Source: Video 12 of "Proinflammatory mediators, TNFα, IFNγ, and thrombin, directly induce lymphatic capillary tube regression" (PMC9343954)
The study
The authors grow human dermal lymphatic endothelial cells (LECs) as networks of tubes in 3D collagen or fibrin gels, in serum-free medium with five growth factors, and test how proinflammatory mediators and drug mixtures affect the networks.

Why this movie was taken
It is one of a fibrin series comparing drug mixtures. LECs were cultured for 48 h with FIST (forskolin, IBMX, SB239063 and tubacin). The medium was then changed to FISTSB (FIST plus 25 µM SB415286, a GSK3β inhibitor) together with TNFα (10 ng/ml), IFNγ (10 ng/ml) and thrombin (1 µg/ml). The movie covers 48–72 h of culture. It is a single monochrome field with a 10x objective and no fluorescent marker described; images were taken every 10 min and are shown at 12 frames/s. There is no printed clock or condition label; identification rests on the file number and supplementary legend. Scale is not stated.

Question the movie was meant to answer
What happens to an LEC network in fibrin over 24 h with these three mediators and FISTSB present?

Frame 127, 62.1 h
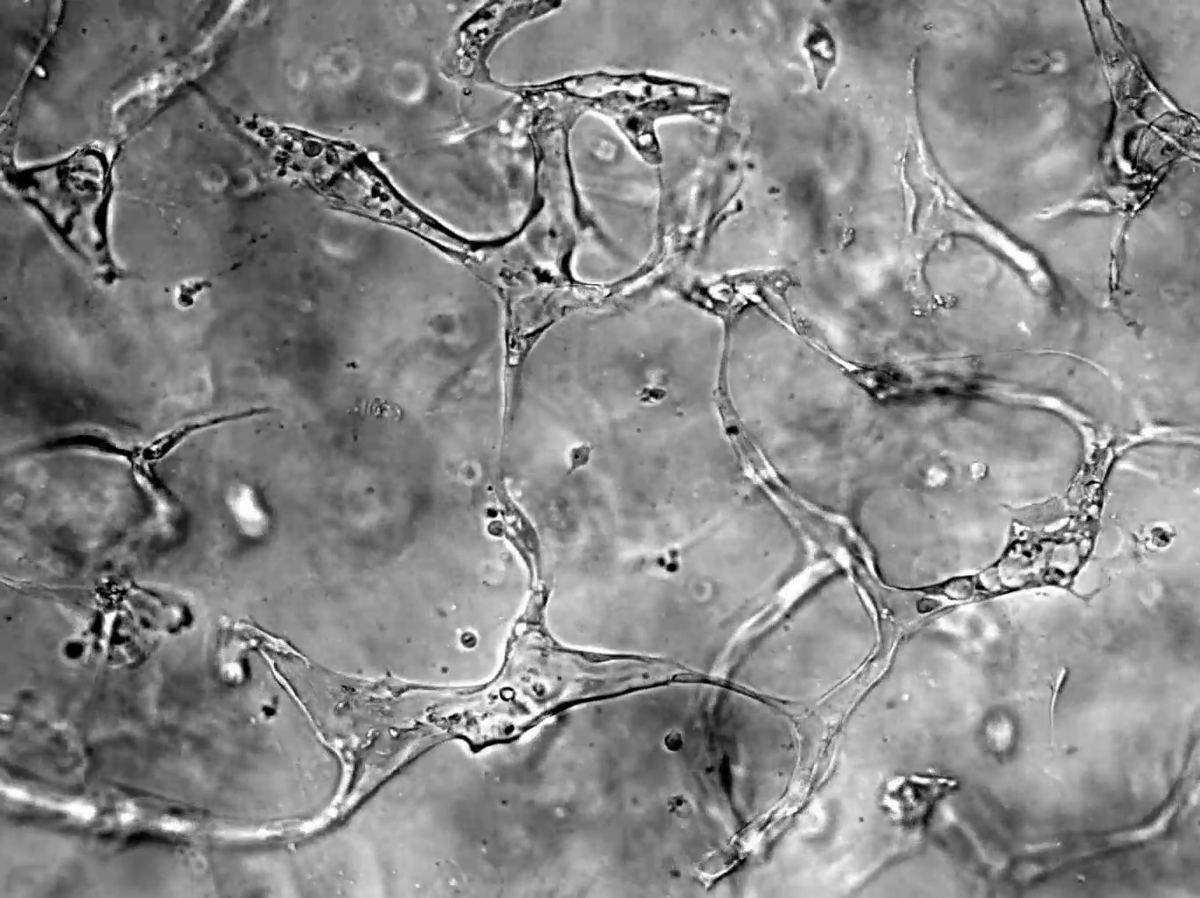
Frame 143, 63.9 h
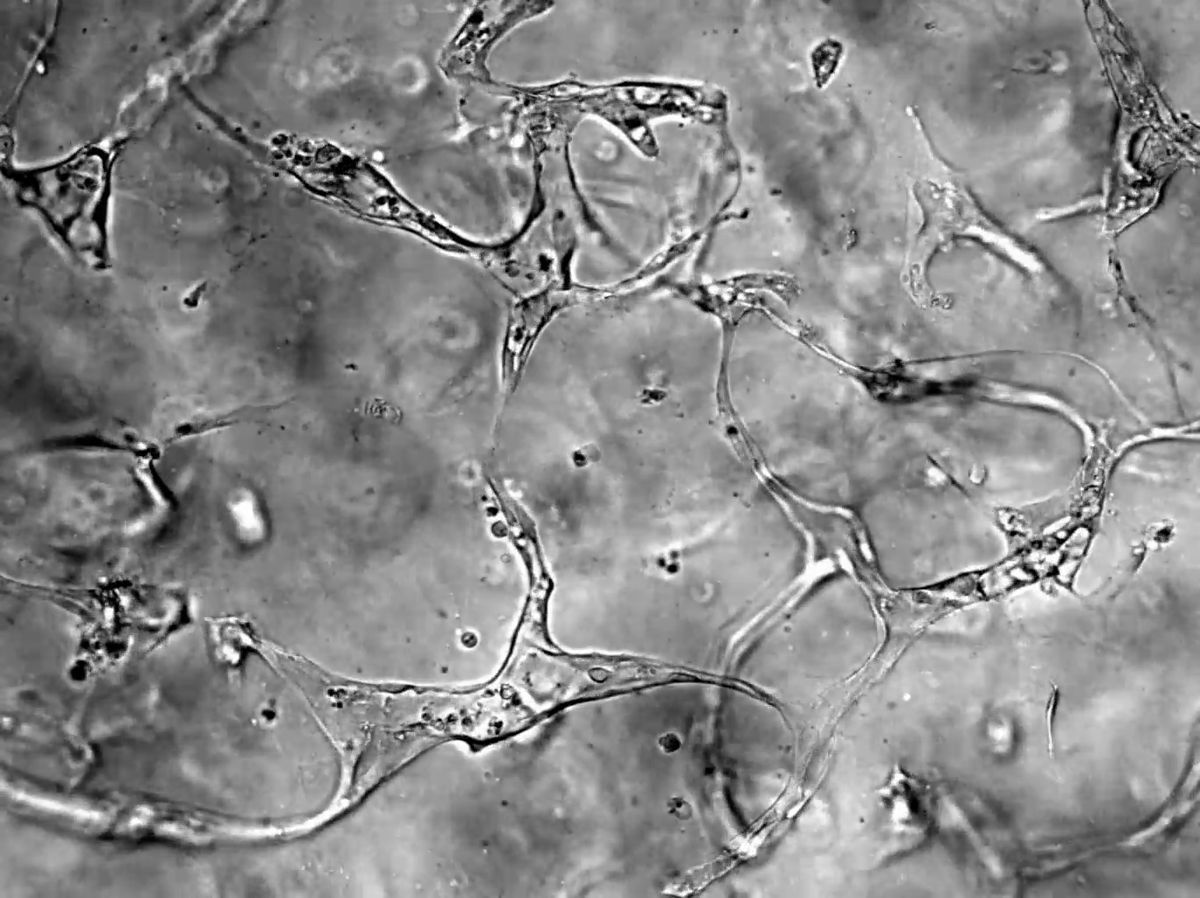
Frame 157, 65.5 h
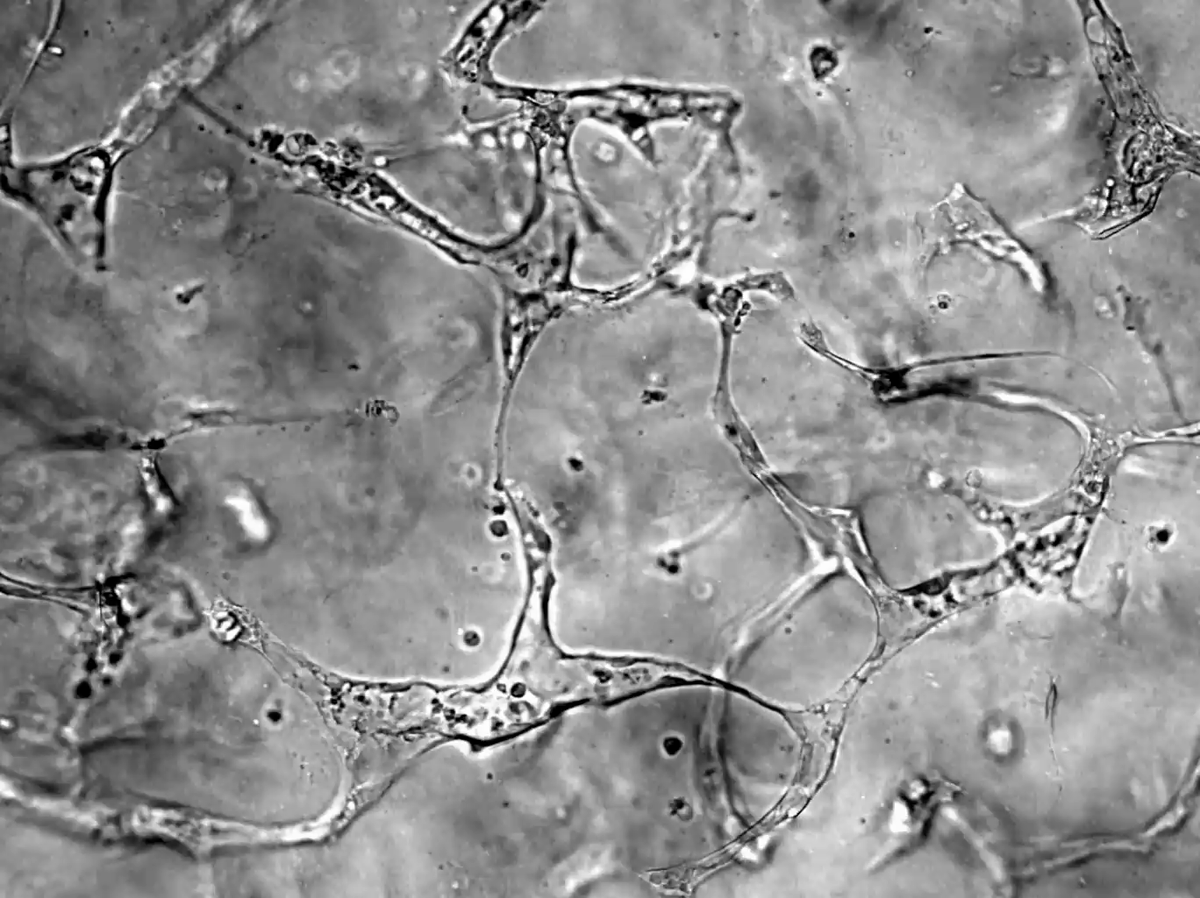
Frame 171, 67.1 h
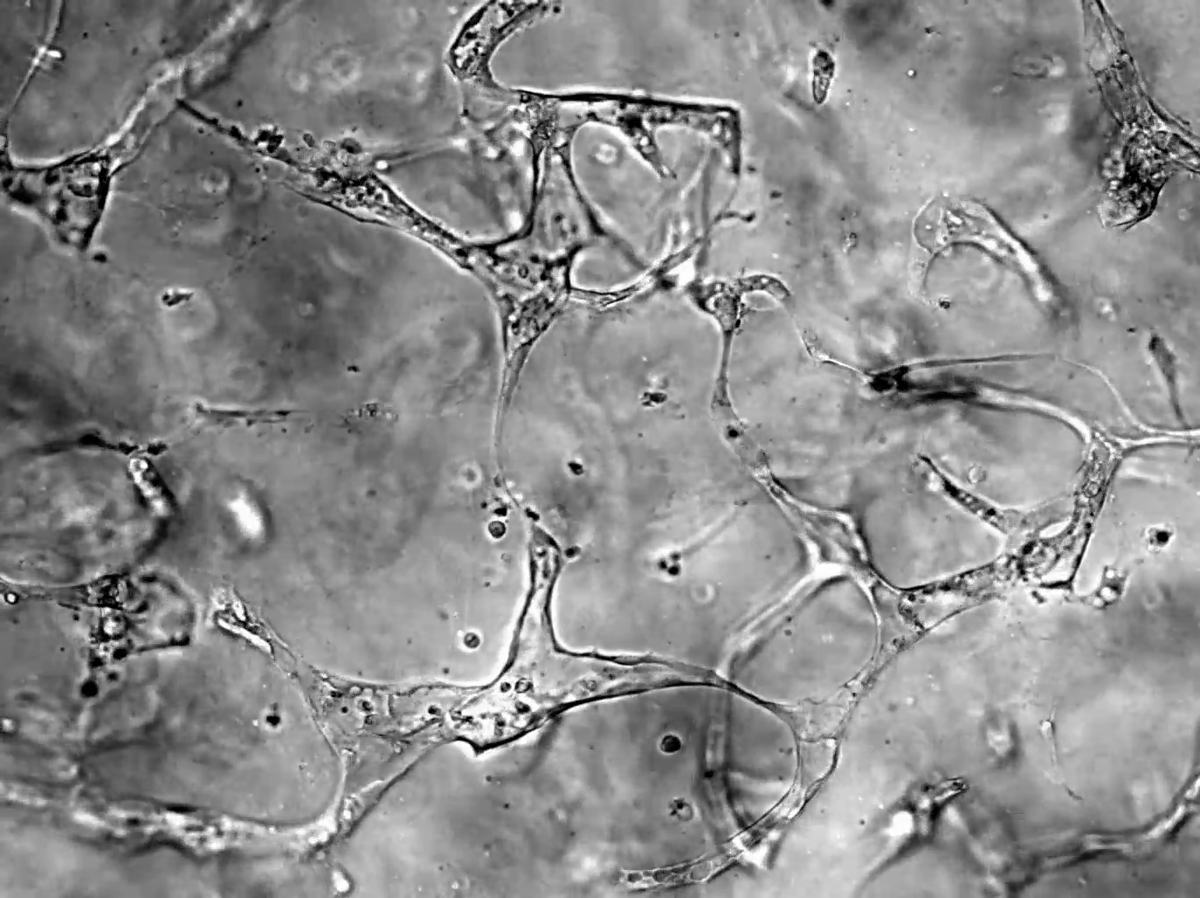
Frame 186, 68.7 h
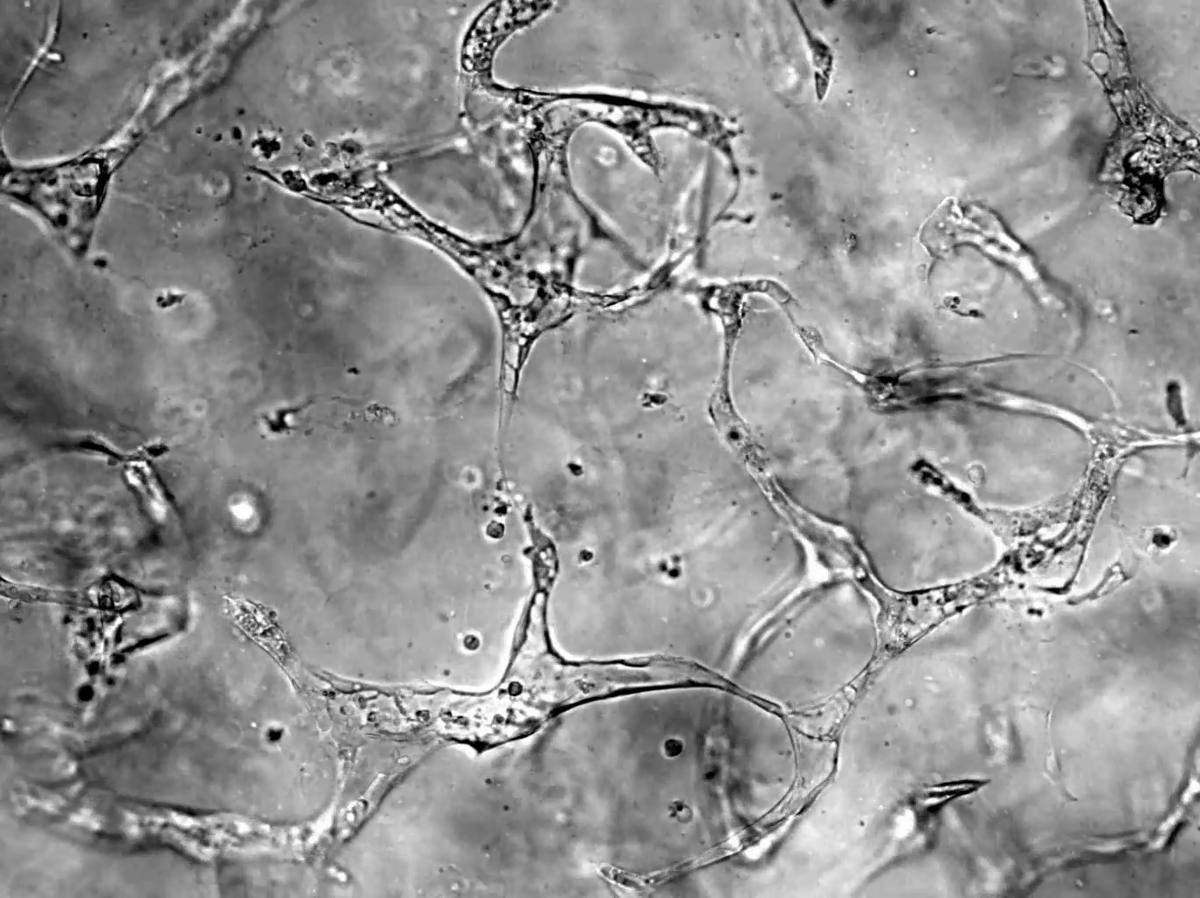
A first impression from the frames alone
Remains of a dead cell sit still for about 6 h, then shift back and forth as the loop around them is redrawn. Seen: after the wedge cell breaks up, its knobbly remains hold nearly the same place from about 61.7 to 67.2 h. From about 68 h they appear as a dark cluster on a fine line. They shift toward the strand by 69.9 h, back by 70.5 h, and toward it again by 72.0 h. At 69.9 h a thin curved process from the strand's left leg seems to reach them, retracing the loop the living cell had closed. Background: endothelial cells can engulf apoptotic bodies. Inference: a neighbouring LEC, or one outside the focal plane, may be probing, dragging or trying to engulf the corpse while using the old contact site. Alternatively, part of the cell survived, or a thread is tugging on debris.

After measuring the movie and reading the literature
Dead cell's remains move as a process arrives
In one lymphatic network under inflammatory stress, the remains of one dead cell stayed put for about six hours and then, as a thin cell process appeared beside them, travelled out, back and out again along roughly the dead cell's old route.

When a lymphatic endothelial cell dies in this network, what happens to its remains? One corpse can be followed here for about eleven hours. The wedge cell below the forked strand collapses within a single imaging interval, at about 60.8 h, into a ball with blebs. The remains stay where they fell, beside the strand's left leg, and dwindle to one compact granule.

What the movie cannot test comes first: contact in depth, ownership of the process, and uptake, because there is one focal plane and no label.

At about 67.6 h a thin dark process becomes visible directly beneath the granule. The granule then travels about 52 pixels toward the strand by 69.7 h, returns about 27 by 70.8 h and goes out about 25 again by 72 h. The kymograph shows this zig-zag without tracking. Image drift is at most 3 pixels, and 7 of 7 isolated granules elsewhere move less than 5. The first reader's observation is right.

The likeliest cause is a living process entering the dead cell's corridor and disturbing what lies in it. Between 69.5 and 69.8 h a continuous arc links the leg tip to the granule, and the process roughly follows the old cell's route, offset by about 10 pixels.

Several measurements limit this reading. The granule creeps about 8 pixels before any process is seen. Granule and tip move in opposite directions in 3 of 5 measured intervals, so steady pushing or pulling by the tip is ruled out; loose sliding along the process, or passive sliding in a channel, remains. At the end the process looks like a detached V, so a survivor of the dead cell, or a second small cell, is also possible.

Engulfment is not shown: the granule is still separate in the last frames. The leg did gain ring-like inclusions while touching the shrinking remains, but vacuoles are normal in these cells.

None of four other movies shows the whole sequence. Isolated granules there mostly stay still. In the Video 10 control one granule shifts as a sprout tip meets it, but it was already drifting.

The source passages read and Figure 6 do not mention this. The closest precedent opened is zebrafish epithelial arms that push apoptotic targets (PMC13522565). This is one clear event, probably of a known kind, in a different cell type. A membrane label with z-stacks would decide whether the process touches the granule and which cell owns it.

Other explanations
1. A survivor: part of the wedge cell, or a second small cell, lived on and re-extended. For: at frames 213-216 the process is a V-shaped object apart from the retracted leg, and it shares the dark look of the original cell. Against: only shrinking remains are visible at the site for about 6 h. About 0.20.
2. Passive sliding of loose debris in a channel left by the old cell, stirred by gel tension or fluid. For: reused corridor, creep before the process is seen, motion opposite to the tip in 3 of 5 intervals, paired lines at frames 209-212. Against: no comparable movement for about 6 h before. The direct test, debris in an emptied corridor without a process, was not available. About 0.16.
3. Active engulfment or tethering. For: the leg touches the remains, which shrink over 62-67 h, and ring-like inclusions appear in the leg from about frame 128. Against: vacuoles are ordinary in these cells and the last granule is not taken in. As main cause of the late movement about 0.05; earlier uptake cannot be judged.
4. Focus change, drift or stabilisation. Excluded for the lateral movement by the static controls; the darkening at frame 177 may be a local change in depth. About 0.01.

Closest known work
Nearest opened: PMC13522565 (passages), zebrafish embryo epithelium: basal protrusions called epithelial arms push apoptotic targets and move them, while separate cups engulf them; it credits the arms to earlier work by the group. Same: dead targets moved by protrusions of living non-professional neighbours. Differs: many labelled and perturbed events in vivo; here one unlabelled LEC event in fibrin, in which pushing is not shown and granule and tip move oppositely in 3 of 5 intervals. What is left as new: the cell type, the reversal and the rough reuse of the dead cell's corridor, in one event.
PMC6031709 (passages opened): apoptotic brain endothelial cells in pruned vessels are cleared by microglia. Same: endothelial death in a remodelling network. Differs: professional phagocytes.
PMC5712531 (abstract only): lists endothelial cells among non-professional phagocytes.
PMC11840724 (abstract only): leptomeningeal lymphatic endothelial cells take up red cells.
PMC6863948 (abstract only): abandoned vessel reuse against new sprouting; related to corridor reuse only.

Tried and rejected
- Simple pushing or dragging by the tip: rejected, because granule and tip move oppositely in 3 of 5 intervals.
- Exact retracing of the old loop: rejected; the best fit is offset by about 10 px.
- Centroid tracking before frame 172 wandered between fragments; the kymograph was used instead.
- The first automatic tracker jumped between objects and was not used; the stricter one mostly found granules in or next to tubes.
- The first isolated-granule control returned nothing, its settings being too strict; the revised one recovers the remains as a positive case.
- One static reference patch failed to register in late frames and was not relied on.
- Uptake of fragments by the leg was left open, because vacuoles are not specific.

